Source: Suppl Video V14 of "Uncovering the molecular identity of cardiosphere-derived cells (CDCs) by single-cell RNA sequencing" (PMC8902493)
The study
The authors compare CDCs, grown from human heart biopsies through 3D spheres and growth factors, with other non-myocyte heart cells, and test in culture what their secreted extracellular vesicles (EVs) do. They also give cardiac fibroblasts (CFs) from neonatal patients the same sphere and growth-factor treatment; the cells growing out are called CFSPhs.

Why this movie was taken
It belongs to the scratch assays testing CFSPh-EVs. By file order, it shows primary human endothelial cells, pretreated with mitomycin C to prevent proliferation, scratched and kept in serum-free medium with CFSPh-EVs. The neighbouring file, V15, is the same type of assay on CFs, so the cell type is not fully certain. Single panel, grey-scale, apparently label-free transmitted light; no fluorescent marker. The printed clock runs from day 0, 0:00 to day 2, 0:00 (48 h). A scale bar in µm is at lower left, its value hard to read (probably 300).

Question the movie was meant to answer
How do the cells and the cell-free area behave over two days after the scratch in the presence of these vesicles?

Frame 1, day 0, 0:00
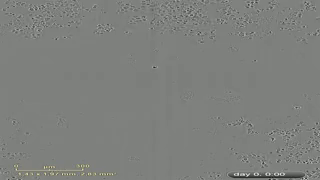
Human cells, probably endothelial though possibly cardiac fibroblasts, have just been scratched from part of their sheet and now face open substrate. In such a sheet, losing neighbours normally frees cells at the edge: Rac-driven actin polymerisation pushes out lamellipodia, integrins grip the matrix, and myosin pulls the cell body forward, while junctions let endothelial followers move with leaders. Mitomycin C crosslinks DNA and blocks division, so the gap should be filled mainly by spreading and migration. Serum-free medium removes most other growth factors, leaving the CFSPh vesicles as the main added stimulus. They may deliver proteins and RNAs that promote motility or survival, but without an untreated control this movie alone cannot isolate their effect.

At time zero the cells have not visibly begun to invade. They form a dense but patchy population along the upper margin, while the opposite margin is well populated only at its right end and nearly bare to the left, so the starting front is uneven. Many cells look small and compact, in clusters and short chains, perhaps not yet fully spread after injury. The few isolated objects in the gap are probably leftover cells or debris; very flat cells could go undetected at this contrast.

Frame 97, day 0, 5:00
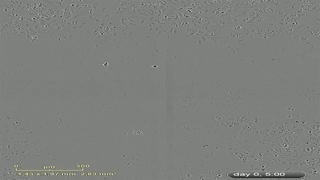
Over these first five hours the cells mostly respread and take on shape, with little advance into the gap. Along the upper margin, compact, grainy clusters have loosened into flatter, more elongated cells that occupy spaces between the former clumps, and the patch at the lower right has changed in the same way. This fits cells rebuilding integrin adhesions and actin protrusions after scratching and medium change, and probably beginning to polarise; the softer contrast is what thinner cells would give. Elongation alone does not settle whether they are endothelial cells or fibroblasts.

The upper front has barely shifted, and its irregular outline persists, so no coordinated sheet movement is evident yet. A few scattered cells remain round and refractile, perhaps weakly attached or injured; with mitomycin C, division is a less likely reason. One compact body in the gap has stayed in place, while another has appeared to its left, probably a detached cell or debris that settled there rather than a migrant from the edge.

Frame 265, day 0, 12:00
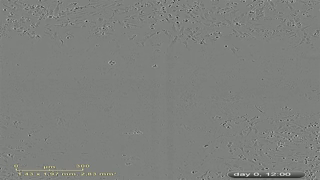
The cells have now moved from respreading to active but loose migration. Around the middle of the upper margin, slender cells reach out of the population and point into the gap; they were already oriented this way by 8 h, and by 12 h they have pushed the front forward by roughly a cell length. This fits cells polarising toward free space, with protrusion at the leading end and myosin contraction bringing up the rear.

Advance is patchy, and much of the margin has moved little. On the lower right, cells lengthen and rearrange into bare spaces within their own patch, while one thin cell lies ahead of its neighbours. Migration therefore looks individual rather than sheet-like, so cell–cell adhesion is probably weak; the spindle shapes suit fibroblasts or stimulated endothelial cells.

The left-hand body in the gap, earlier called a detached cell or debris, has changed shape and crept steadily while its neighbour stayed put, so it is more likely a living, attached cell.

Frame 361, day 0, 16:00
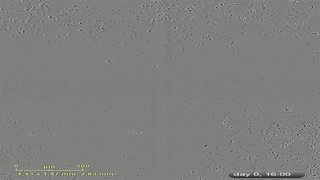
The boundary cells keep migrating as individuals, and the most motile now separate from the population behind them. Below the middle of the upper margin, two slender cells lie clear of their neighbours and another reaches out near the right end, while much of the margin between them advances little. Such scouts probably hold their polarity with few firm cell–cell contacts, so they break away instead of pulling followers along.

In the lower-right patch, cells change positions and gather around small bare spaces, but their outer edge barely moves. The thin cell ahead of that patch fades and sharpens again in the same place, so it is not yet migrating. To the left, sparse cells on that side lengthen, and the lone attached cell in the gap creeps slightly farther, becoming more compact.

The printed field size suggests the picture is squashed along the closing direction, so the advance is probably greater than it looks. Most of the gap remains open.

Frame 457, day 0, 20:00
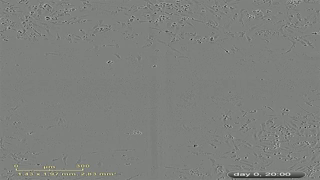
The boundary cells are invading as a loose fringe rather than a sheet. Near the middle of the upper margin, scattered slender cells now occupy a strip roughly 100 µm deep that was nearly empty at 16:00. Allowing for the squashed picture, most of them still lie closer to the gapward axis than across it, so protrusion toward free space is holding in many cells. Not in all: at the left of the margin a slender cell pointed inward at 18:00, then separated and lay parallel to the front by 19:00, and one or two near the middle also lie sideways. Without neighbours to hold polarity, Rac-driven protrusions may compete and turn such cells.

At the far right, elongated cells in file reached some 300 µm beyond the margin by 18:00. At 19:00 the leading one was slipping past the edge of the field, so it was lost from view while still deep in the gap, not seen to retract.

In the lower-right patch, cells lengthen and rearrange, with a few slender cells ahead at its far right edge. Along the bottom of the sparse lower-left side, several slender cells have appeared. Beside the patch, a compact body has crept left by roughly 50 µm, mostly after 17:00, while nearby objects stayed put, so it crawls or is pulled by a thin neighbour. The lone attached cell in the gap has almost stalled.

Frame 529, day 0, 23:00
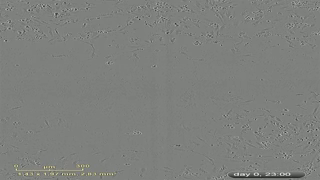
Cells behind the upper front are now joining into strands rather than filling a sheet. By 22:00 one chain runs obliquely across the left half of this population, and by 23:00 a second lies above it, with barer substrate between. Cells probably align by following neighbours' tracks and through end-to-end contacts; actomyosin tension could then gather them into lines. Adhesion may therefore be stronger than my earlier "weak" reading. Endothelial cells form such cords in other cultures, but fibroblasts also align, so identity stays open.

Closure proceeds only through scattered cells ahead of these strands. A slender cell at the left end of the lower strand has hung into the gap since 21:00, while the long cells that pointed inward at the upper right are no longer there. The lower-right patch spreads and opens bare spaces inside, and a few thin cells at its far right edge lie farther forward. On the sparse lower-left side, slender cells are becoming more numerous along the bottom. The compact body beside the patch moved another 75 µm or so left, faster after 21:00; so steady a track fits persistent migration parallel to the gap, although a thin cell dragging a detached body would look similar.

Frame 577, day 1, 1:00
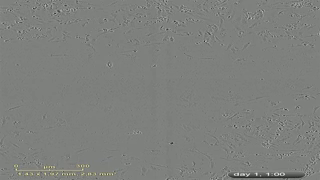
The strands behind the upper front are breaking up again, so contacts between these cells look short-lived. The upper chain has largely scattered and the lower one has shortened, its cells spreading back into the bare spaces. My reading of stronger adhesion now looks overstated: the cells probably align briefly by contact guidance and pulling, then move apart.

In the lower-right patch a new oblique row of compact cells forms while barer substrate opens beside it, so this population also rearranges internally. At its far right edge, a cell stretched toward the gap at midnight; an hour later the cells there lie mostly sideways, with little net advance.

The slender cell that bent into the gap at the upper left keeps nearly its full reach, so its adhesions hold even while the strand behind it loosens. A thin cell beyond the middle of that front has shifted sideways. The lone gap cell has lengthened along the gapward axis to roughly 80 µm and moved about 20 µm back toward open space, so it is spread and polarised, not rounding. The left-creeping body has slowed, covering roughly 25 µm, mostly before midnight.

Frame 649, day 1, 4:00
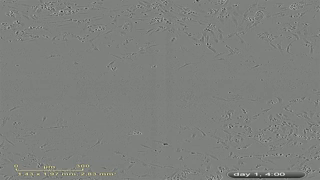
In the lower-right patch, the cells are gathering again into strands and arcs around bare substrate. The oblique row of compact cells disperses, while a short file near the bottom lengthens from 2:00 into a long chain by 4:00. Curved rows form above it, the foremost at the patch's far right edge. Cells probably follow neighbours' tracks, with contraction sharpening the lines; strands seem to recur rather than simply fail.

More cells at the upper right point into the gap by 4:00, and slender cells left of the middle form a loose oblique line ahead of the front. On the sparse lower-left side, slender cells have spread upward from the bottom of the field, and single ones lie several hundred µm ahead of them, so this margin is advancing too. A wide cell-poor band still separates the two sides.

The lone gap cell moves some 30 µm farther into the gap by 2:00 and then shows two adjoining bodies, one slender and one compact. It had looked lobed since the first day and did not round up beforehand, so it is more simply a small cluster loosening, or a cell joined by a newcomer, than a division. The left-creeping body covers about 30 µm, mostly by 2:00, with a thin process beside it.

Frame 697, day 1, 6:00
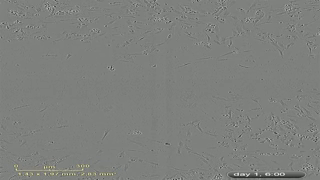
The cells keep exchanging contacts, so the new strands are again temporary. In the lower-right patch the long file near the bottom has broken by 5:00, leaving a shorter segment by 6:00. The foremost arc at that patch's far right edge gives way to slender cells lying side by side on an oblique axis. Contraction and contact guidance probably order cells locally, but their adhesions turn over within hours, and the patch's edge gains little ground.

At the upper front, cells left of the middle now trail from the population into the gap as a loose chain, and thin cells farther right stretch into an oblique line ahead of the front, some 150 µm deep once the squashed picture is allowed for. Elongation and advance therefore go together here. At the far right, a branched cell extends inward. A slender cell on the sparse lower-left side moves steadily gapward, leading the other slender cells that now populate that side.

The paired bodies of the lone gap cell have drawn into a compact cluster rather than separating. The left-creeping body has stalled.

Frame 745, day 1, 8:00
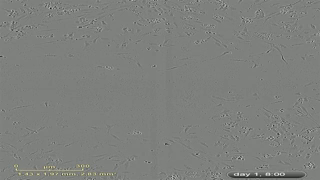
Individual cells now push deeper into the gap at several points, without the population following. At the upper right, a branched cell narrows into one long process by 7:00 and keeps extending inward to 8:00, as if one protrusion had won over its competitors. Left of the middle, the loose chain comes apart while its foremost cell turns gapward, so scouts advance as contacts release. Near the middle, another cell and a body well ahead of it stretch apart along an oblique line, joined by a thin strand that is probably a tail or retraction fibre.

In the lower-right patch, the bottom file holds until 7:00, then splits. Slender cells align obliquely toward the gap, and a thin cell at the far right edge, probably the same one throughout, moves ahead. New streaks of aligned cells behind the upper front again suggest short-lived contact guidance.

From the lone gap cell's cluster one slender part stretches out to the left by 8:00 while the rest stays compact, as if a second cell were crawling off. On the lower left, spread cells now form a thin population several hundred µm deep, and the gapward-moving cell has come about 150 µm since 4:00. The left-creeping body stays stalled, and most of the central gap remains open.

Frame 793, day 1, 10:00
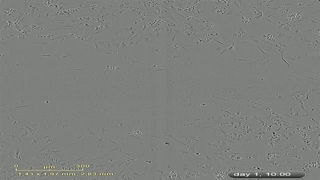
Cells ahead of the margins keep protruding, some toward the gap and some across it. At the upper right, the branched cell's inward process persists and its tip advances modestly, roughly 30 to 40 µm allowing for the squashed picture, suggesting its adhesions hold. Near the middle, the cell that trailed a long oblique strand at 9:00 pulls into a shorter, branched shape by 10:00, probably by releasing that tail, while the thin body at the strand's far end slides about 70 µm along the gap.

The lone gap cell contracts by 9:00, and a thin cell lies just beyond its left end, then farther left at 10:00. The slender partner has therefore crawled off from the compact cell, so the cluster held at least two cells; where the second came from was not seen.

The lower-right patch loosens around wider bare spaces. Slender cells at its far right bow into an arch at 9:00, then leave a long strand pointing largely toward the gap, probably drawn straight by tension. The left-creeping body stays stalled, the compact lower-left cell rounds up and barely advances, and the gap remains open in its centre.

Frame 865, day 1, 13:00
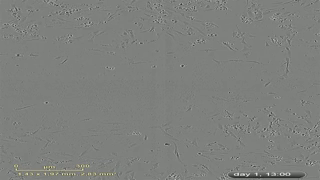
At the far right, the upper cell's long inward protrusion has turned into real migration. Its tip probed and forked by noon; by 13:00 thicker bodies followed and the tip lay some 130 µm farther in if the squashed picture is allowed for. The whole file spans about 350 µm, so it is probably two or more cells end to end, the leader's front adhesions holding while myosin drew the bodies forward. A slender cell of uncertain origin lies just beyond the tip, ahead of the opposite patch, so scouts nearly bridge the gap here, though no contact is visible.

Elsewhere cells still travel along the gap. Thin cells right of the middle form a line of roughly 200 µm, probably joined end to end, and a compact one at the far left creeps some 70 µm inward from the field edge. The left-creeping body below keeps its place; a long slender cell has come to lie beside it, and others fill the lower-left side around it.

In the lower-right patch, the oblique strand breaks up while other cells regroup around wider bare spaces. A dark, round body near the middle, unmoved since 11:00, is probably a detached cell or debris.

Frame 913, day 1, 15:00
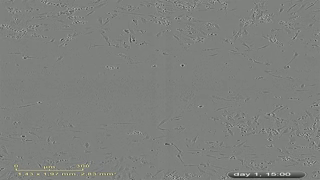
The far-right file has come apart and stopped advancing. At 14:00 one cell of it has gathered into a compact body with a thin tail behind, roughly 100 µm short of where the file's tip had been, and at 15:00 it sits at nearly the same place. Thin cells lie where the tip was. Either the leading part retracted, or, as likely, the front cell broke contact and moved on sideways while the one behind contracted with its rear still attached.

The near-bridge does not become a contact. Slender cells between the two fronts lie mostly along the gap by 14:00, and by 15:00 more thin cells are scattered in this narrowest stretch, raising occupancy without joining the margins. The long line right of the middle splits into separate oblique cells, supporting my guess that several cells were joined end to end.

In the lower-right patch, a new oblique file at 14:00 has dispersed an hour later, while cells at its front point gapward. At the upper left, strands sharpen again. Left of the middle, a slender cell reaches obliquely toward the gap, which remains wide open there. The compact cell at the far left has stopped creeping.

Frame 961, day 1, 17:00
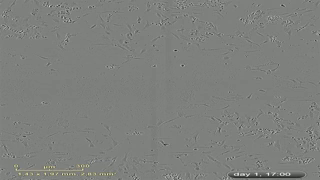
Cells in the lower-right patch have drawn into a ring around a rounded bare space. Its lower side was already a loose band at 15:00, the outline closes in by 16:00, and by 17:00 the hole is nearly encircled. Contraction pulling cells together while their contacts hold would open such a space. Endothelial cells form similar rings in early networks elsewhere, but the outline alone does not identify them, and it adds little to closure.

The far-right scout respreads into an oblique spindle, about 45° off the gapward axis, by 16:00, and by 17:00 it appears to bend into a loop with a slender neighbour. The meeting probably redirected it, and the near-bridge remains unformed. Left of the middle, a thin chain from the upper front now reaches the stationary compact body in the gap, apparently touching it, so advance there is real but narrow. At the far left, the compact cell that had crept in from the field edge has lost its thin tail but keeps its place. Beyond it, two other small cells lie up to about 130 µm deeper in the gap.

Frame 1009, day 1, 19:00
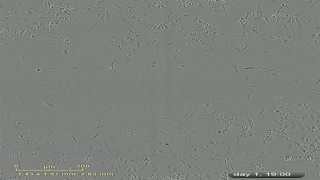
The cells in the lower-right patch have already let their ring go, so it was another short-lived arrangement rather than a stable network. By 18:00 its gap-facing and left sides open and the lower band shortens; by 19:00 that band has become oblique clumps. Contacts under contraction probably failed faster than they were reinforced.

The far-right scouts are redirected along the gap: their loop is undone by 18:00, and an hour later one slender cell lies parallel to the front with an oblique one at its end. Just ahead of the opposite patch, two cells appear to touch at 18:00 and lie apart at 19:00, resembling a brief encounter.

Left of the middle, the thin chain shortens and regroups nearer the population. The compact body it reached now bears an upright process, either its own protrusion or a chain cell left on it. At the upper left, a cell points gapward at 18:00, then lies compact and detached ahead of its neighbours. At the far left, the compact cell stays where it stopped; deeper in the gap, a separate thin cell lengthens to roughly 100 µm along the gap beside a compact one. A central band of the gap remains open.

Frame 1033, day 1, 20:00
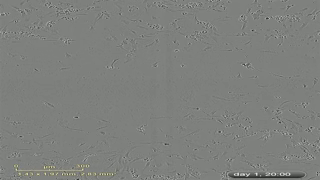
Several cells are shortening from stretched to compact forms, the contraction phase of crawling, so they change shape more than they close the gap. At the far right, one of the end-to-end scouts has gathered into a thick body with a thin tail, while slender cells beside it form a longer line. In the lower-right patch, an oblique spindle appears to have collected near its gapward end, as if rear adhesions let go.

Deep in the gap on the far left, the thin cell that stretched along the gap an hour ago has contracted to a short spindle at one end of its former length, and the compact cell that lay beside it stays separate.

Inside the lower-right patch, clumps spread and join into a shallow arc above the bare space, while the bottom band thins. Contacts are probably reforming on one side as they fail on the other. At the upper left, the detached cell respreads perhaps 40 µm farther inward. The upright process left of the middle persists. The gap stays wide open on its left and centre, but at the far right only scattered bare stretches separate the two sides.

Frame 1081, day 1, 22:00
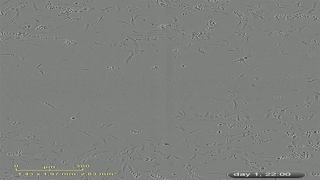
Some cells at both margins point more directly into the gap, although few have travelled far. Along the middle of the lower margin, the long curved form breaks up by 21:00 and a fan of slender, oblique cells spreads in its place, the front of the population that has been filling this side. Just ahead of the lower-right patch, thin cells lying along the gap swing oblique, then one stands nearly upright by 22:00. Deep on the left, a slender form about 120 µm long, one cell or two end to end, now also stands gapward. These cells probably lose their sideways protrusions and re-form Rac-driven fronts toward free space.

The far-right scout respreads from its compact, tailed shape into a branched one, as if several protrusions were competing again, and its body ends up some 70 µm nearer its own front, so it has lost ground. The line of cells beside it disperses.

In the lower-right patch, the arc above the bare space parts by 21:00 and fragments, while cells clump at its right, again suggesting contacts that fail under tension.

Left of the middle, the upright process has vanished by 21:00 and the compact bodies remain, so it retracted or was a cell that left. Nearby, a slender cell stretches gapward from the upper front.

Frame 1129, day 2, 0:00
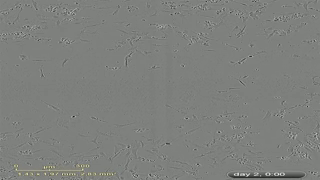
After 48 h the cells remain motile and have narrowed the gap without closing it. The cell-poor band across its left and middle is now roughly half its starting width, near 0.5 mm, and at the right it is broken into stretches under about 0.2 mm. Both sides contributed: scattered scouts stand some 200 to 300 µm beyond the old upper front, and the lower-left side, nearly bare at first, carries a loose population.

Many scouts still hold a gapward axis once the squashed picture is allowed for. Left of the middle, the slender cell straightens and its tip advances about 50 µm, and two more upright cells stand farther left. At the narrow right-hand stretch, the nearly upright cell tilts by 23:00 and is no longer distinguishable at midnight, while others lie steeply oblique or along the gap. The far-right scout resolves its branches into one long oblique axis by 23:00, so one protrusion pair probably won, but it gains little inward.

In the lower-right patch, cells thin out between two groups and gather to either side, opening a wide bare corridor, again consistent with contraction outpacing adhesion. On the lower left, a thin cell appears beside a stationary dark body, then slides along the gap.

Advance by separate cells with few durable contacts probably limits closure. Without a control, the vesicles' contribution remains unknown.

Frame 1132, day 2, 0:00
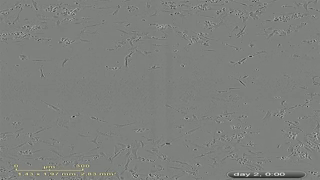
The cells show no change here: the clock still reads day 2, 0:00, and every cell, including the thin processes and compact bodies beside the lower margin, keeps its place and shape. This is the same moment held on screen, so the stillness does not mean that migration has stopped; the cells were still moving in the preceding hours.

The endpoint therefore stands as described: scattered slender cells lie in a gap that remains mostly open, widest to the left of the middle. Whether these cells would have closed it later, and how much the vesicles helped, cannot be judged from this movie alone.

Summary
Human cells, probably endothelial though possibly fibroblasts, respond to a scratch by protruding, gripping and contracting toward free space, with division blocked by mitomycin C. By 5:00 on day 0 the compact clusters had mostly respread, with little advance. From about 12:00, slender scouts left the upper margin one by one instead of pulling a sheet behind them. Behind them, cells aligned into strands (22:00–23:00), then dispersed within hours; a ring in the lower-right patch closed by day 1, 17:00 and opened by 19:00. Contacts probably form and fail under contraction faster than they mature. Allowing for the squashed picture, most elongated scouts point closer to the gapward axis than across it, though some turn sideways. The clearest inward runs are both at the far right: elongated cells about 300 µm beyond the margin at day 0, 18:00, which left the field, and a file that advanced from about day 1, 5:00 to 13:00, then split, compacted and turned. Meanwhile the nearly bare lower-left side filled with spread cells, first along the bottom by day 0, 20:00, clearly by day 1, 8:00 and densest at 48 h. The upper population became looser, and the gap narrowed without closing.

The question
Partly answered. In the presence of the vesicles the cells stay motile for 48 h. The cell-poor band shrinks from roughly 0.9–1.0 mm to about 0.5 mm across the left and middle, and from about 0.8 mm to broken stretches under 0.2 mm at the right. Comparing day 0, 3:00 with day 2, 0:00 shows both margins contributing, by loose scouts above and a thin population below; day 0, 23:00 and day 1, 8:00 and 19:00 show the stages between. Whether the vesicles speed, slow or leave closure unchanged cannot be told: no untreated control of these cells was identified, the starting edge is uneven, and the cell type is uncertain. Elsewhere, exosome release by CDCs supported endothelial migration (PMC5091915), so a promoting effect is plausible but not shown here. Several other assays of the series show longer spindle cells fanning out of denser sheets, which hints that these are a different cell type or density, not which one.

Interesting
1. Strands, arcs and a ring recur, then dissolve. This could reflect an abortive endothelial network or fibroblast alignment; I am confident of the recurrence, not the cause. Live VE-cadherin imaging, myosin inhibition and CD31/PDGFRα staining would help separate these.

2. Scouts keep a gapward axis yet close little as a group. Only about a fifth lie across the gap, so poor orientation is not the main limit; loss of contact with followers, or tip retraction as in the far-right file, may be. I am fairly sure of the orientation, unsure of the limit. Tracking labelled nuclei, with and without vesicles, would compare speed, persistence and follower coupling.

3. The lower-left side fills despite mitomycin C: cell-bearing area in a strip there rises from about a tenth to about two fifths. Cells appear first at the bottom, so they probably enter from outside the field, though flat cells becoming visible or escaped division could contribute; the lone gap cluster held at least two cells, but no rounding or division was seen. I am confident of the filling, unsure of its source. Nuclear labelling with wide-field tracking and EdU would distinguish these, and would show how much closure is migration.

